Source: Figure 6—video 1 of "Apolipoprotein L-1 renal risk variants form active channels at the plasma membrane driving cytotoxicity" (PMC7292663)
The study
The authors express variants of human APOL1, a channel-forming protein, in cultured mammalian cells and test how the kidney-risk variants G1 and G2 affect the cells. In the RUSH system, tagged APOL1 is held in the endoplasmic reticulum until added biotin releases it synchronously.

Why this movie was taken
To follow cytoplasmic calcium and plasma membrane voltage together in the same cells. CHO cells were co-transfected with RUSH-G2, GCaMP6f and FliCR for 24 h, then given 80 µM biotin. Live widefield imaging, one frame every 5 min; the printed clock (h:min:s) runs from about 0:30 to 4:06, apparently time after biotin. Columns: GCaMP6f (green, cytoplasmic calcium sensor, brighter when calcium rises), FliCR (red, membrane voltage sensor, brighter on depolarization, used as a surrogate for sodium entry), and merge. The two rows appear to be two separate fields. The cells shown were selected by the authors, not picked at random. Scale bar 20 µm.

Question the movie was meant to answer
After G2 is released, do calcium and membrane voltage signals change, when relative to each other, and does cell appearance change?

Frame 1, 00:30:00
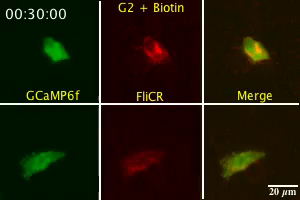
Two CHO cells, one per field, are still at or near rest while G2 APOL1 is probably only starting its journey to the surface. Mammalian cells normally keep cytoplasmic calcium near 100 nM, about ten-thousand-fold below the outside, using calcium pumps in the plasma membrane and ER. The Na⁺/K⁺-ATPase and potassium leak keep the membrane voltage negative inside. A cation channel inserted in the plasma membrane would let calcium and sodium run down these gradients, and this experiment asks whether G2 does so, and in what order. Biotin has freed G2 from its ER hook; in other RUSH work, cargo usually takes tens of minutes to a couple of hours to pass through the Golgi to the surface. G2 itself is not imaged here, so its location is inferred.

At 30 min both cells are spread and angular, with tapered, attached edges and no swelling. GCaMP6f fills the cytoplasm at a modest level, and FliCR is weak, so these serve as the baselines. The upper cell's brighter FliCR patch lies inside the cell, probably sensor held in secretory membranes, which would not report surface voltage. Brightness differences between the two cells may simply reflect expression, so each cell must be compared with itself.

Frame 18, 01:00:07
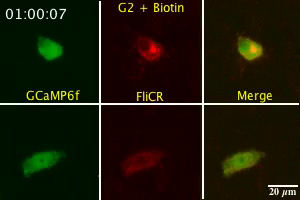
Both cells are still holding their ion gradients an hour after biotin. GCaMP6f in each stays near its own 30-min level, and FliCR shows no sustained rise, so pumps and potassium leak are coping with whatever G2 has reached the surface. Either too few channels have arrived or they are not yet conducting enough; without G2 in view, the movie cannot separate these.

The cells remain mechanically active. The upper cell shifts gradually and draws its tapered body into a more compact shape, with faint FliCR-bearing strands outside it, probably retraction fibres or thin protrusions of membrane. With no calcium or voltage change, this looks more like ordinary crawling than injury. Its bright FliCR patch gathers beside a FliCR-poor oval, probably the nucleus, which fits sensor in the Golgi region and supports the earlier reading. The lower cell trims its ragged edge but stays elongated; the small GCaMP6f-poor spot in its middle could be a nucleolus or a vacuole. Neither cell is visibly swelling.

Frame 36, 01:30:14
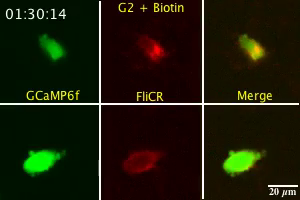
The lower cell is losing control of its cytoplasmic calcium, and its voltage sensor begins to brighten over the same minutes. GCaMP6f begins climbing at about 1:15, gains further by 1:25, then jumps until the display saturates at 1:30, so the true peak is hidden. A rise that builds over several frames suggests calcium entry or release outpacing the pumps rather than a brief signalling spike. G2 channels reaching the surface are a likely cause, but ER calcium release could contribute. FliCR becomes more rim-like, and summed over the whole cell it is about a fifth above baseline at 1:15 and 35-45% above by 1:30. At this frame interval neither signal clearly leads, as expected if one opening let in both calcium and sodium. The gain is large for voltage alone, however: FlicR1 changed by only a few percent per 100 mV in HEK cells (PMC7540930, which doubts its own low value), so more or redistributed sensor probably contributes.

As calcium climbs, this cell shortens into an oval and small knobs appear at its margin, perhaps early blebs or retraction remnants from calcium-driven actomyosin contraction. The upper cell narrows too, but its GCaMP6f stays near baseline and its FliCR rises only about 5%, so shape change alone does not signal calcium loading; its G2 may be arriving later or in smaller amounts.

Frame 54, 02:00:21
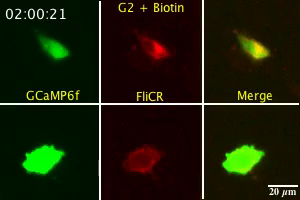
The lower cell has moved from a calcium rise to a sustained calcium load, and its FliCR signal has climbed with it. GCaMP6f stays saturated in every frame for 30 minutes, which favours continuing entry, probably through G2 channels, over a single emptying of the ER: released store calcium would normally be pumped away. In a companion recording of a G2 cell with an ER calcium sensor, the ER signal does not fall as cytoplasmic calcium rises. Saturation hides any further climb or partial recovery. FliCR summed over the cell grows steadily to about 75-80% above its first half hour by 2:00. The sharp rim at 1:55 is mostly a crisper focus, because the total barely changes then. Depolarization probably contributes, but so large a gain needs extra or redistributed sensor as well.

This cell is stressed but alive. Its margin becomes lobed, puts out a round knob by 1:40, then turns angular, and most protrusions are remodelled within 5 minutes. Such reversibility suggests blebbing and contraction by working actomyosin, rather than only the retraction remnants considered earlier. Retained GCaMP6f argues against gross membrane rupture. Its slightly broader outline is not firm evidence of swelling, because saturation exaggerates the edges.

The upper cell draws its rear into a thin taper, with a slight GCaMP6f gain by 2:00 and FliCR nearly a fifth above its baseline.

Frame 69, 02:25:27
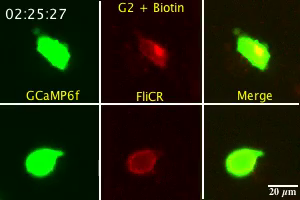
The upper cell now loses calcium control too, about 45 minutes after the lower one, and again its FliCR rises in the same period. GCaMP6f brightens clearly at 2:05-2:10 and saturates most of the body by 2:15-2:20, so entry or release outpaced the pumps within minutes. The wider end saturates before the thin rear, but it is probably thicker and was already brighter, so this need not mark the entry site. FliCR keeps its internal patch, but the rest of the cell brightens around it, and the total goes from nearly a fifth above baseline at 2:00 to about 40% by 2:25. Clipping of the patch makes that a low estimate. The delay between cells fits different amounts or arrival times of surface G2. By 2:25 this cell has a broader, angular margin, and a dim GCaMP6f-containing knob sits at its rear tip, perhaps a bleb or a retraction remnant.

The lower cell, still saturated, loses its lobes and rounds up, keeping one tapered tail. Its smoother rim suggests blebbing has stopped and attachments are releasing, or early swelling is smoothing the membrane. Its FliCR, which traces that rim, has levelled off, gaining only about 5% since 2:00.

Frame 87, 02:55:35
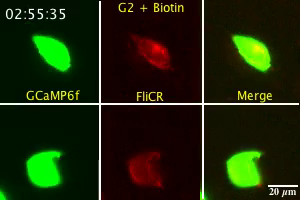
Both cells now carry a sustained calcium load while their FliCR signal keeps growing. GCaMP6f stays saturated throughout, so the upper cell's load has lasted about 40 minutes, again favouring continuing entry, probably through G2, over one ER release. Since 2:25 the upper cell's total FliCR has gained a further 20% or so, as its internal patch gives way to finer strands and a brighter cell body, perhaps because secretory membranes are rearranging. The lower cell's total gains roughly 15-20%, mostly after 2:45, although it looks dimmer because the sensor is spread over a footprint about a third larger. Continuing depolarization is possible, but membrane redistribution and added sensor could produce the same gains.

The lower cell broadens, fastest after 2:45, and by 2:55 has a concave edge between two corners. This is typical of contractile cortex pulled between two attachments, so the rounding at 2:25 was not lasting detachment. FliCR-bearing membrane already lay near the second corner from about 2:30, perhaps marking an adhesion or protrusion there.

The upper cell smooths into a tapered leaf shape. Its rear knob condenses to a bright dot by 2:40 and is gone by 2:50, either shed or reabsorbed. Neither cell shows gross rupture.

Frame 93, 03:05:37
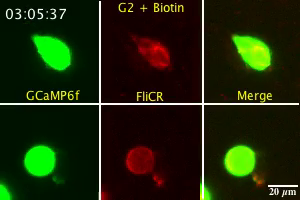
The lower cell has lost its hold on the substrate and become a sphere, a shape that suggests it is swelling. It draws in its upper corner by 3:00, then rounds completely within the next 5 minutes. FliCR-rich, GCaMP6f-poor fragments stay behind at the second corner, which supports an adhesion there: the cell probably tore or retracted away, leaving membrane. Contraction alone could round it, but a sphere nearly 20 µm across is large for a rounded CHO cell (usually about 12-15 µm). Sodium entry with chloride and water following would explain that, although glare inflates the apparent size.

FliCR over this sphere looks brighter than at 3:00, but the total from cell and fragments is only about 5% higher. Most of the change is therefore the same sensor packed into a smaller, thicker outline, and rounding itself brings no abrupt depolarization signal. GCaMP6f remains saturated and inside, arguing against gross rupture.

The upper cell stays attached and calcium-loaded. Its wide end rounds slightly, while its FliCR redistributes without a clear overall rise.

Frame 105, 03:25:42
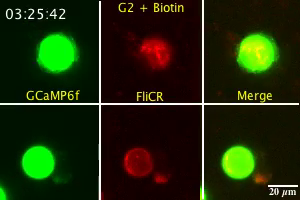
The upper cell now follows the lower one into rounding, and swelling becomes more convincing. It broadens slowly while its rear tail holds until 3:15, then loses the tail and rounds up by 3:20, leaving faint FliCR-bearing strands where it was attached. Simple retraction should shrink a flat cell's footprint, yet this sphere, roughly 25 µm across at 3:25, covers more area than the leaf shape did. Sodium and chloride entry with water following is the likely cause, although saturated glare adds some width. The fuzzy, GCaMP6f-containing fringe at 3:25 may be small blebs.

Upper-cell FliCR makes its sharpest gain as the cell rounds, about a quarter in total between 3:15 and 3:25. Thickening alone should concentrate sensor rather than raise the total, but the gain is strongest in internal clumps rather than a rim, so it cannot be read simply as surface depolarization. The lower cell stays spherical and enlarges slightly at most; its total FliCR creeps up by less than a tenth since 3:05, with a clearer rim. Calcium loading preceded rounding by over an hour in both cells. GCaMP6f is still retained, so neither has grossly ruptured.

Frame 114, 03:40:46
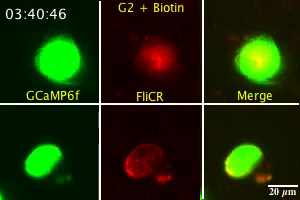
The two cells now diverge: the upper one keeps swelling, while the lower one loses its spherical shape. The upper cell widens stepwise to nearly 30 µm, which fits continued sodium and chloride entry with water following. Its FliCR clumps blur into a diffuse glow with a bright centre. Internal membranes may be dispersing, but a tall cell lifting out of focus would look similar and also exaggerate the width, so this is not clear further depolarization. The ragged GCaMP6f fringe suggests small blebs or membrane strands.

The lower cell stays round until 3:30, flattens on one side by 3:35 and is bean-shaped by 3:40, with little change in projected area. Its cortex is probably contracting on one side and pushing cytoplasm into a broad, FliCR-poor lobe, perhaps a large bleb; uneven weakening of the cortex could do the same. The sphere was therefore not a fixed endpoint. Its FliCR rim persists, brighter at one end, possibly from folded membrane. Retained GCaMP6f still argues against gross rupture in either cell.

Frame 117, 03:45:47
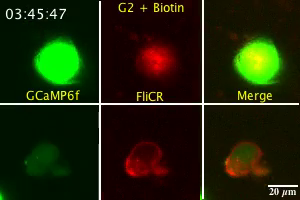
The lower cell has probably lysed: within one 5-minute interval, its GCaMP6f falls from saturation to a faint haze. GCaMP6f is a soluble protein, far too large for an ion channel such as G2, so its loss points to a torn plasma membrane, probably weakened by swelling and prolonged calcium load. Calcium recovery would also dim the sensor, but so abrupt a fall alongside a change in shape makes it unlikely in this failing cell. FliCR stays because it is anchored in membrane, outlining a ghost that no longer holds a meaningful voltage; its brightness should not be read as depolarization now. It drops by only about 3% as GCaMP6f empties out, so little calcium-sensor light spills into its channel and the earlier FliCR gains were not just that.

The dim GCaMP6f remainder is about even between the cytoplasm and the round, FliCR-poor domain. That domain lies where the broad lobe bulged at 3:40, which fits a bleb, though a swollen nucleus is possible. A new lobe reaches the membrane fragments beside the cell, perhaps spilled cytoplasm or collapsed bleb.

The upper cell stays spherical, saturated and intact, without clear further swelling.

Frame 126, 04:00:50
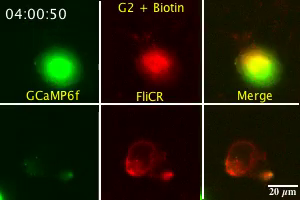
Lysis of the lower cell is now confirmed: almost all its remaining GCaMP6f is gone by 3:50 and never returns, whereas FliCR-bearing membrane persists as a ghost. The round domain and the cytoplasm empty over the same few minutes, and only a faint residue stays in the FliCR-rich base, so the domain was not sealed off from the leak. FliCR now traces nearly its whole circumference, but at about 15 by 18 µm it would be a greatly swollen nucleus, so a bleb remains possible. The side lobe narrows into a compact body still holding some GCaMP6f, probably a resealed or trapped fragment.

The upper cell stays saturated to 3:55, then within 5 minutes keeps only a bright GCaMP6f core in a soft halo. Its membrane may be starting to leak sensor; a cell lifting out of focus would blur too, but FliCR does not dim or spread over the same interval. Its FliCR gains about a tenth at 3:55, possibly late depolarization, but because it is central rather than at a rim, collapsing membranes could explain it.

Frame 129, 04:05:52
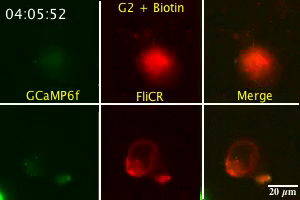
The upper cell has now probably lysed as well, completing the sequence the lower one went through. Within 5 minutes its GCaMP6f falls from a saturated core to a faint haze, while FliCR stays bright. Focus loss alone would have dimmed both, so soluble sensor most likely escaped through a torn membrane; the halo at 4:00 may have been its beginning. FliCR slips by only about 3%, so, as in the lower cell, very little of it was spilled GCaMP6f light. A ruptured cell cannot hold a meaningful voltage, so what remains reports membrane-bound sensor.

The lower ghost barely changes, and its compact side fragment still holds some GCaMP6f, consistent with a resealed piece.

In both cells, calcium and FliCR began rising within the same few frames, rounding and probable swelling followed 70-110 minutes later, and lysis came about 40-45 minutes after rounding. FliCR kept climbing to more than twice its baseline, far beyond a few percent per 100 mV, so the timing suggests depolarization alongside calcium entry but the size does not measure it. These are two selected cells without a control here, so G2 as the cause remains an inference.

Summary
CHO cells keep cytoplasmic calcium very low and membrane voltage negative using pumps and potassium leak. Surface cation channels would run both gradients down, and the movie fits that, although G2 itself is not seen. Both cells hold resting GCaMP6f past 1:00 after biotin. The lower cell's calcium climbs from about 1:15 and saturates the display by 1:30; the upper cell's follows about 45 minutes later, clear by 2:05-2:10 and saturated over most of the body by 2:15-2:20, perhaps because less G2 arrived or it arrived later. Whole-cell FliCR starts up over the same frames in each cell and keeps climbing. The calcium load persists, favouring continuing entry over one ER release, while the cells stay attached and remodel their edges. The lower cell rounds at 3:05 and the upper at 3:20; the upper then widens to nearly 30 µm, probably swelling as sodium, chloride and water enter. Soluble GCaMP6f then abruptly disappears, at 3:45 in the lower cell and 4:05 in the upper, while membrane-bound FliCR remains, indicating probable lysis.

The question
Mostly answered. Both signals rise after release, and together as far as 5-minute frames can tell. In the lower cell FliCR is about 35-45% above baseline at 1:30 and 75-80% at 2:00; in the upper it is nearly 20% up at 2:00 and about 40% at 2:25, long before rounding. Little of this is GCaMP6f light, because FliCR drops only about 3% when GCaMP6f leaves at lysis. Depolarization with calcium entry is therefore likely, but its size is not measured, and FliCR at 4:05 cannot report voltage in ruptured cells. Other work on G1 in HEK cells found sodium and potassium shifts hours before calcium rose (PMC10904047), an order not seen here. Appearance changes clearly: spread cells (0:30) become spheres (3:05, 3:40), then ghosts (4:05). This movie has two selected cells and no control. In a companion recording, unreleased G2 and released G0 CHO cells show no abrupt calcium rise, which supports released G2 as the cause.

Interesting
1. Both cells survive prolonged calcium loading (about 150 and 120-135 minutes from onset to lysis), yet lyse 40-45 minutes after rounding. Swelling may set the time of death more closely than calcium does. Low confidence from two cells. Test: add osmotic protectants or remove external sodium or calcium separately, measuring volume and lysis in many cells.

2. FliCR more than doubles before lysis, yet FlicR1 changed by only a few percent per 100 mV in HEK cells (PMC7540930, which doubts its own low value). More sensor, its redistribution, or a calcium or pH effect on it probably adds to voltage. The rise is clear; its cause is not. Test: patch-clamp cells during the rise, and repeat with a voltage-insensitive FliCR and with unreleased G2.

3. A compact fragment beside the lower ghost still holds GCaMP6f at 4:05, suggesting a resealed piece of cytoplasm. Moderate confidence, because trapped or bound sensor would look similar. Test: add a membrane-impermeant dye, and bleach the fragment to see whether its sensor is mobile and enclosed.

